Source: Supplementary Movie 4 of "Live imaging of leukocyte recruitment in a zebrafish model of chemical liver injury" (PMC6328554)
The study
The authors express the bacterial enzyme nitroreductase (NTR) in the hepatocytes of transparent zebrafish larvae and bathe the larvae in the pro-drug metronidazole (Mtz), which NTR converts into a cytotoxic compound. They ask what kind of damage this does to the liver and how neutrophils and macrophages respond.

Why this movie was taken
It shows the liver and macrophages after 24 h in 5 mM Mtz; a companion movie shows an untreated larva. Hepatocytes carry fabp10:NTR-mTurquoise2 (described as cyan, appears blue here); macrophages carry mpeg1:eGFP (green). Liver imaging was done on anaesthetised larvae at 8 days post fertilization, mounted ventral side up in agarose. Single panel; each frame is a projection of a spinning-disk confocal z-stack. The printed clock runs from 00:00 to 15:00 (15 min), over 46 frames, so about 20 s apart if evenly spaced; playback is 6 frames/s. Scale bar 50 µm.

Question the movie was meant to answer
After Mtz treatment, where are the macrophages relative to the liver, what do they look like and do over 15 min, and what do the hepatocytes look like?

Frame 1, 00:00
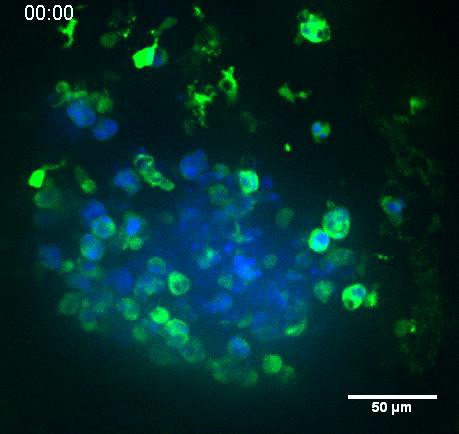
The larval liver is normally a compact epithelium of closely packed hepatocytes, bordered by sinusoids and bile canaliculi, with mobile macrophages that sense damage and clear debris. Here the hepatocytes make NTR fused to mTurquoise2, so they convert metronidazole into a toxic product and injure themselves; mpeg1:eGFP marks the macrophages. The movie asks how these phagocytes behave once damage is advanced.

After 24 h of drug, the liver has lost its epithelial order. Hepatocyte signal sits in separate, rounded bodies roughly 10–15 µm across and in smaller fragments, over a diffuse haze that is probably out-of-focus or released material. Rounding and detachment fit dying cells, but the marker alone cannot tell apoptosis from necrosis.

Macrophages crowd the injured tissue, especially its margins. Many are round and swollen, with eGFP forming a rim around mTurquoise2-positive contents, as expected of phagocytes loaded with hepatocyte remains. Because this is a projection, some pairs may only overlap in depth, and weak round eGFP signals are less certain to be macrophages. Beyond the main liver mass, several macrophages keep branched or elongated shapes with processes, probably the searching form, although a few rounded, loaded cells lie there too. Whether any are migrating or engulfing needs later frames.

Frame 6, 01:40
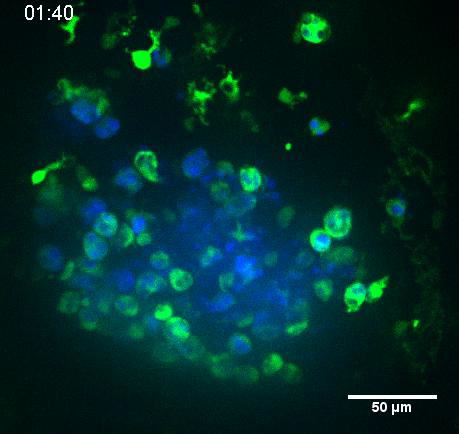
The macrophages are alive and actively remodelling, while the hepatocyte remains are almost inert. At the liver margin, one elongated macrophage pulls in the extension pointing into the tissue, shortening from about 27 to 20 µm in 100 s, most of it in the first 40 s, and becoming a compact teardrop around dark, vacuole-like spaces. Retraction this fast probably reflects actomyosin contraction; its upper end barely moves, so this is a shape change rather than migration.

Outside the main mass, the left-hand searching cell's body shrinks as its process thickens, as if cytoplasm were flowing into it. The small macrophage beside a loaded cell on the opposite margin pushes out a pointed protrusion away from its neighbour. Near the two detached hepatocytes, a rounded eGFP-positive lobe flattens along the side of one of them, perhaps probing it, but no engulfment is completed.

Most round, loaded macrophages keep their place and contents, consistent with slow digestion or reduced motility. The hepatocyte bodies neither fragment nor visibly change; their slight common shift, about 1 µm, is tissue drift.

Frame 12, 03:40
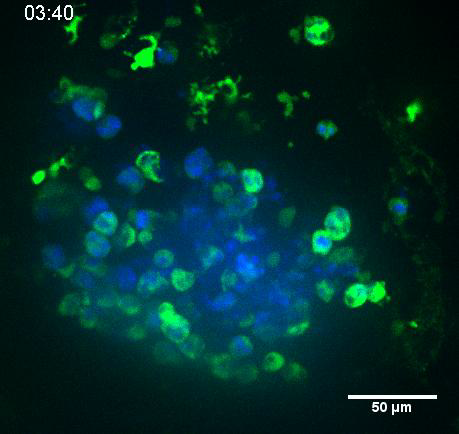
Loaded macrophages are neither quiescent nor all fixed in place. In the touching pair at the liver margin, the smaller cell pushes out a short lobe and the larger one raises a faint, thin cap; both are largely withdrawn by 03:40, with mTurquoise2 cargo retained. These could be ruffles or blebs. On the left side of the liver, two cargo-filled cells have each crept about 4 µm since the start, while hepatocyte bodies around them moved 1 µm or less, so slow crawling with cargo is likely. In the small loaded cell outside the liver, mTurquoise2-positive bodies shift position, probably as phagosomes are moved or the cell turns.

In the pair near the gut-side margin, the small macrophage withdraws its pointed protrusion and rounds up against its loaded partner. In the pair at the lower margin, another closes the gap to a loaded cell; contact or depth overlap, rather than fusion, is the safer reading.

Searching cells change more. One stretches the neck to its terminal knob until no link shows by 03:40, apparently pinching off a piece about 4 µm across. The left-hand cell's process thins into beads, and the teardrop cell opens into a crescent. The bright macrophage turns angular, extends a lobe, and lays an eGFP spot on the adjacent mTurquoise2-positive remnant from 02:40.

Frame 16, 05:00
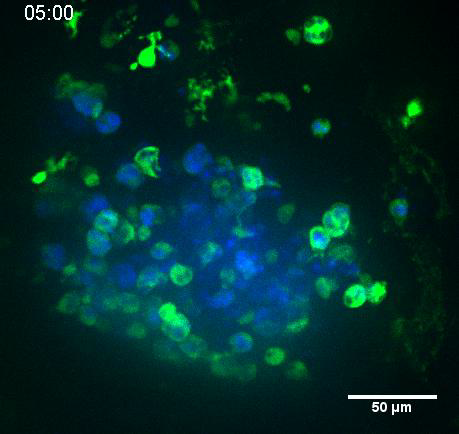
Macrophages are now reaching toward hepatocyte debris, and even a loaded cell does so. At the upper liver margin, a round, cargo-filled macrophage that had been smooth sends out a tapered process about 8–9 µm long between 04:20 and 05:00, across small mTurquoise2-positive fragments. Its body stays put, so a full phagocyte apparently keeps the ability to probe, probably by local actin assembly. Deeper in the mass, a small irregular macrophage lengthens a thin thread to about 7–8 µm, reaching the rim of a neighbouring faint, loaded body.

Outside the liver, the bright angular macrophage rounds into a teardrop with a narrow-necked process, while an eGFP streak brightens across the adjacent mTurquoise2-positive remnant. This strengthens the probing interpretation, although depth overlap remains possible and nothing is engulfed. The searching cell that lost its knob extends its front about 10 µm sideways and slightly withdraws its lower end, consistent with repolarisation. Its detached piece stays behind, now roughly 18 µm from the cell, so it is probably a shed fragment unless an unseen thread joins them.

Hepatocyte remains stay unchanged, so the activity lies in the phagocytes.

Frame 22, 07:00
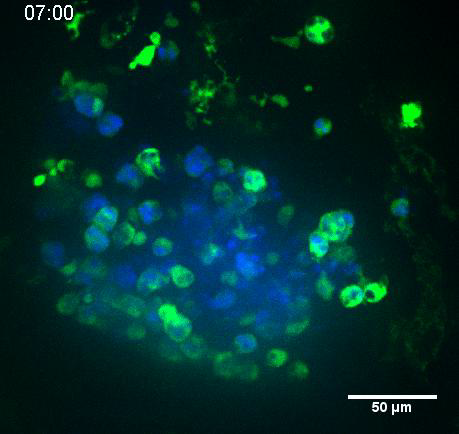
The macrophages' contacts with debris prove to be brief probes. The loaded cell at the upper margin shortens its process to a stub by 06:00 and loses it by 06:20, leaving the mTurquoise2 fragments in place. The eGFP streak across the remnant fades over a similar period, with no engulfment. Deeper in the mass, the thin thread shortens and dims but a stump remains, so this cell pulls back only in part.

Cargo-filled cells keep reshaping. In the touching pair, the larger cell broadens from about 15 to 20 µm and its mTurquoise2 cargo shifts outward, while its partner bulges toward the liver. In the pair near the gut-side margin, the smaller macrophage opens a dark, round space about 4–5 µm across by 05:40, which persists. This is probably a vacuole, such as a macropinosome or a phagosome with unlabelled contents.

The right-hand searching cell stretches a tail by 05:40, then gathers into a broad, ruffled body by 06:40. Its eGFP signal has risen more than twofold since 03:40 as its outline grew, most simply because the cell climbs into the imaged depth rather than making more eGFP. The faint macrophage that lay against the large loaded cell outside the liver has moved off by a few micrometres and extends a tapered process away from it.

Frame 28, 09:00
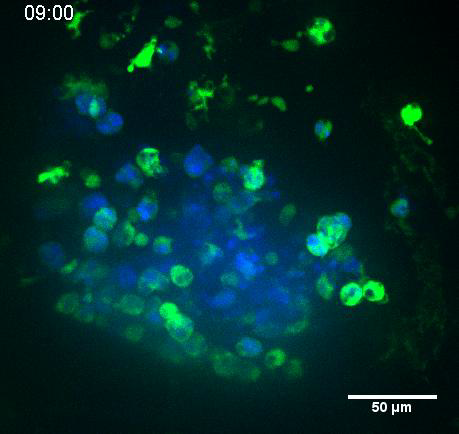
The searching macrophages move cytoplasm along their processes, and one relocates by doing so. The left-hand cell's beads thicken and join into one ragged body about 17 µm long, and its main mass now lies about 8 µm from where it was at 07:00, at the former process. This supports the beads having been parts of a single cell and looks like a body flowing into its own extension. The right-hand cell draws its ruffled edge into a round body, then sends out a thin, knob-tipped process that reaches about 15 µm by 09:00. The body stays put, so this is more probably an exploratory extension than a trailing tail.

The bright macrophage beside the mTurquoise2-positive remnant absorbs most of its upper knob and becomes triangular. A small eGFP-positive spot returns on the remnant from 07:40, suggesting repeated probing, still without engulfment.

Near the two detached hepatocytes, the compact eGFP-positive body overlying one of them brightens sharply at 08:00. A ring-shaped macrophage outside the liver also brightens then and dims again, so this moment is mostly a depth shift.

The loaded cell at the upper margin raises a new lobe by 08:40, and a cargo-filled cell at the lower margin creeps about 4 µm. The vacuole persists beyond three minutes; hepatocyte remains stay largely unchanged.

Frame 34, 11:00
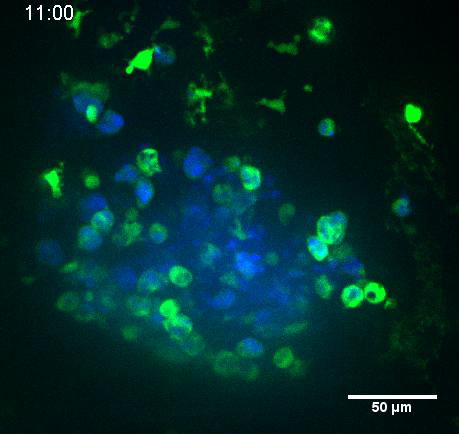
At least two macrophages travel with their cargo. At the liver's upper left, an mTurquoise2-filled body with an eGFP rim moves about 10 µm outward toward the vacuolated macrophage at the margin, led by an eGFP-rich cap and stretching along its path. Deeper on the same side, a round eGFP-rimmed cell with cargo advances roughly 8 µm in the same direction. Hepatocyte bodies nearby shift less than 1 µm after drift, so movement at 4–5 µm/min is crawling, and the shared direction and timing suggest a common cue or path, though this is a guess.

The left-hand searching cell turns its long axis by roughly 90°: a new lobe grows out at right angles by 09:40 and the original body is drawn in by 10:00, as expected if the actin-driven front is re-formed elsewhere. The right-hand cell's process becomes thin and beaded and nearly loses its visible connection to the body.

The large loaded cell far outside the liver keeps fading as its dark and mTurquoise2-positive compartments blur, probably as it sinks out of the imaged depth. The upper-margin loaded cell resorbs its lobe by about 09:40. In the vacuole-bearing macrophage, a faint veil appears beyond the edge from 10:40 and condenses by 11:00 into a small eGFP-positive piece, probably part of a ruffle or a thinly tethered tail. Hepatocyte remains change little.

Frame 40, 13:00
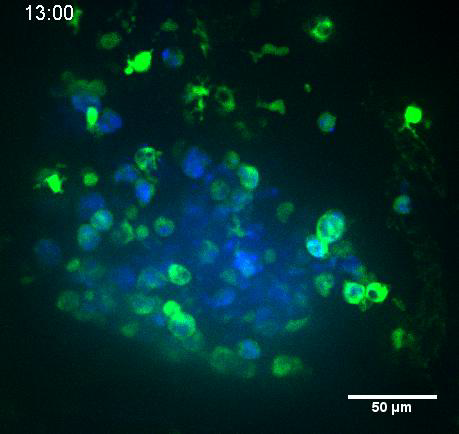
Travel by loaded macrophages is intermittent. The mTurquoise2-filled body that crept outward stops beside its neighbour by about 12:00, while the round, eGFP-rimmed cell deeper on the left creeps another 3–4 µm.

Outside the liver, the bright teardrop macrophage loses contact with the adjacent remnant around 12:00 as its tip withdraws, and its body rounds up, so this probe also ends without engulfment. Both partners separate: the remnant, a round mTurquoise2-positive body with an eGFP patch on its far side, moves 4–5 µm away although the tissue hardly drifts. A dead hepatocyte should not crawl, so this body is probably itself carried inside a dim, loaded macrophage.

At the two detached hepatocytes, the compact eGFP-positive body that lay over one of them now protrudes between the pair, as if a macrophage were squeezing through.

The searching cells also move on. The elongated faint macrophage, already well clear of the large loaded cell, shifts its body 7–8 µm farther between 12:00 and 12:40. The left-hand cell gathers into a compact body with fine processes. The right-hand cell's process, joined to its body again, has shortened to about 8 µm.

In the touching pair, the larger loaded cell smooths into an oval with its cargo retained. Several eGFP-positive bodies brighten together at 13:00, probably through a small depth shift rather than sudden recruitment.

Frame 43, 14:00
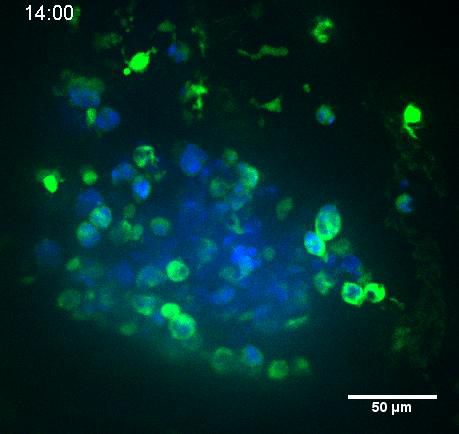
The bright macrophage resumes probing, but its target is leaving. Between 13:20 and 14:00 it sends a thin, kinked process back toward the mTurquoise2-positive remnant, while the knob at its opposite end narrows onto a fine neck. The remnant moves about 5 µm farther away in this minute, more than the 2–3 µm shift of the surrounding tissue and in a different direction. The process stops short and nothing is engulfed.

Farther along, the elongated searching cell lengthens its tapered front by about 7 µm, whereas the left-hand cell draws in its spikes and becomes more compact. These cells probably extend and retract protrusions independently.

Loaded macrophages keep remodelling around their cargo: in the touching pair, the larger cell elongates while its partner becomes pointed. Near the gut-side margin, the vacuole's eGFP rim now looks open on one side, through either thinning cytoplasm or an opening to the outside. The cargo-filled cell at the lower margin moves on by several micrometres.

The ring-shaped macrophage that brightened outside the liver at 13:00 is gone by 13:20. It was visible at the start and had faded since, so it has probably slipped below the imaged depth and briefly came back into it. Hepatocyte remains show no clear change beyond drift.

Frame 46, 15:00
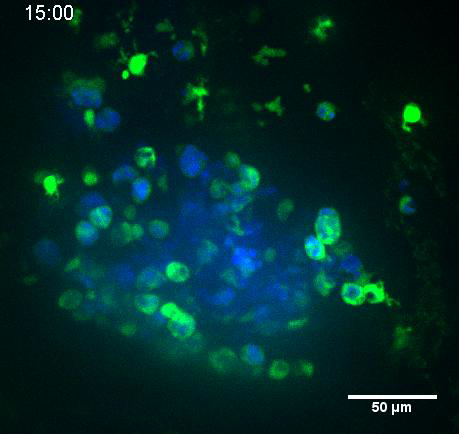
The macrophages end the movie still moving and probing around largely unchanged hepatocyte remains. The small loaded cell outside the liver, almost fixed for the first 11 minutes, has moved about 5 µm away from the organ since 13:00, so an apparently idle full phagocyte can start to travel. The mTurquoise2-positive remnant drifts a few micrometres farther from the bright macrophage, whose kinked process still stops short while several fine processes now fan out from its opposite side.

The vacuole-bearing macrophage loses its round outline and sends ragged processes outward; by 15:00 these visibly meet the small eGFP-positive piece beyond its edge. That piece is therefore more probably a tethered tail or an extension than a shed fragment. The dark space persists.

The elongated searching cell withdraws its thin front, shortening from about 28 to 18 µm, mostly by 14:40, but its body keeps the ground it gained. The right-hand cell draws in much of its process, while the left-hand cell puts out fine spikes again. The vacuolated macrophage at the upper-left margin pulls in its ragged edge and is now compact, about 12–13 µm across.

Over 15 minutes, then, macrophages carry hepatocyte material, probe repeatedly and in several cases crawl, but no new engulfment is completed, suggesting that much of the uptake came earlier.

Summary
Hepatocytes expressing NTR activate metronidazole and poison themselves, and macrophages gather to clear the remains. At 00:00, after 24 h of drug, hepatocyte signal sits in rounded bodies and fragments, and many macrophages are swollen around mTurquoise2-positive contents. Outside the main mass, branched or elongated macrophages extend and retract processes, and some travel: the left-hand one flows into its own beaded process by 09:00 and turns its long axis by about 10:00; a faint one leaves a loaded neighbour and ends about 24 µm away. Many loaded macrophages stay put, but several crawl with cargo: two on the left of the liver cover 17–19 µm over the movie, moving fastest between 09:00 and 11:00, and one at the lower margin about 12 µm. A bright macrophage probes a remnant, loses contact around 12:00 and reaches again by 14:00 as the remnant moves off, probably inside a dim macrophage. No engulfment is completed. Most hepatocyte bodies move no more than about 3 µm beyond drift, so most death and uptake probably came before filming.

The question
Macrophages lie within the injured liver, along its margins and just outside it. Many are round with mTurquoise2-positive contents (00:00, 09:00, 15:00); others are branched or elongated. Over 15 min they reshape and probe; many keep their place, but several loaded and searching cells travel 10–24 µm. Hepatocytes appear as rounded, separated bodies and debris. In the untreated companion movie the liver is one continuous mass, and the far fewer macrophages are branched or elongated, lie around it and show no obvious mTurquoise2 cargo, so the rounded, loaded state goes with treatment, in one larva of each kind. A review citing this study also reports macrophage recruitment and engulfment of hepatocyte debris after NTR ablation (PMC6904306). Projection leaves some internalisation uncertain, and cells that brighten or fade may be changing depth. Recruitment and engulfment are not seen here, and the mode of death is unresolved; in zebrafish retinal neurons a newer NTR with the same drug mainly caused parthanatos, with variable evidence of apoptosis (PMC13474575).

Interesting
1. Loaded macrophages still probe and crawl (05:00; 09:00–11:00; 13:00–15:00). Cargo does not abolish migration, though speeds differ widely between cells. Displacement is well supported, since nearby hepatocyte bodies stay almost fixed; carriage is moderately so, because of projection. Test: track loaded and empty cells in 3D with a membrane marker, over hours.

2. One macrophage near the gut-side margin keeps a dark vacuole from 05:40 to 15:00, even as its outline becomes ragged. It could be a macropinosome, or a phagosome with unlabelled or degraded contents. Persistence is clear, identity is not. Test: fluid-phase dextran, PI(3)P and lysosomal reporters.

3. mTurquoise2 cargo stays visible in loaded macrophages that remain in focus. Digestion may be slow, but mTurquoise2 tolerates acid well (pKa 3.1, PMC6508812), so its fluorescence cannot show that phagosomes failed to acidify. Confidence is high for persistence, low for digestion rate. Test: pair it with a pH-sensitive hepatocyte reporter, or inhibit the vacuolar ATPase and follow cargo for hours.

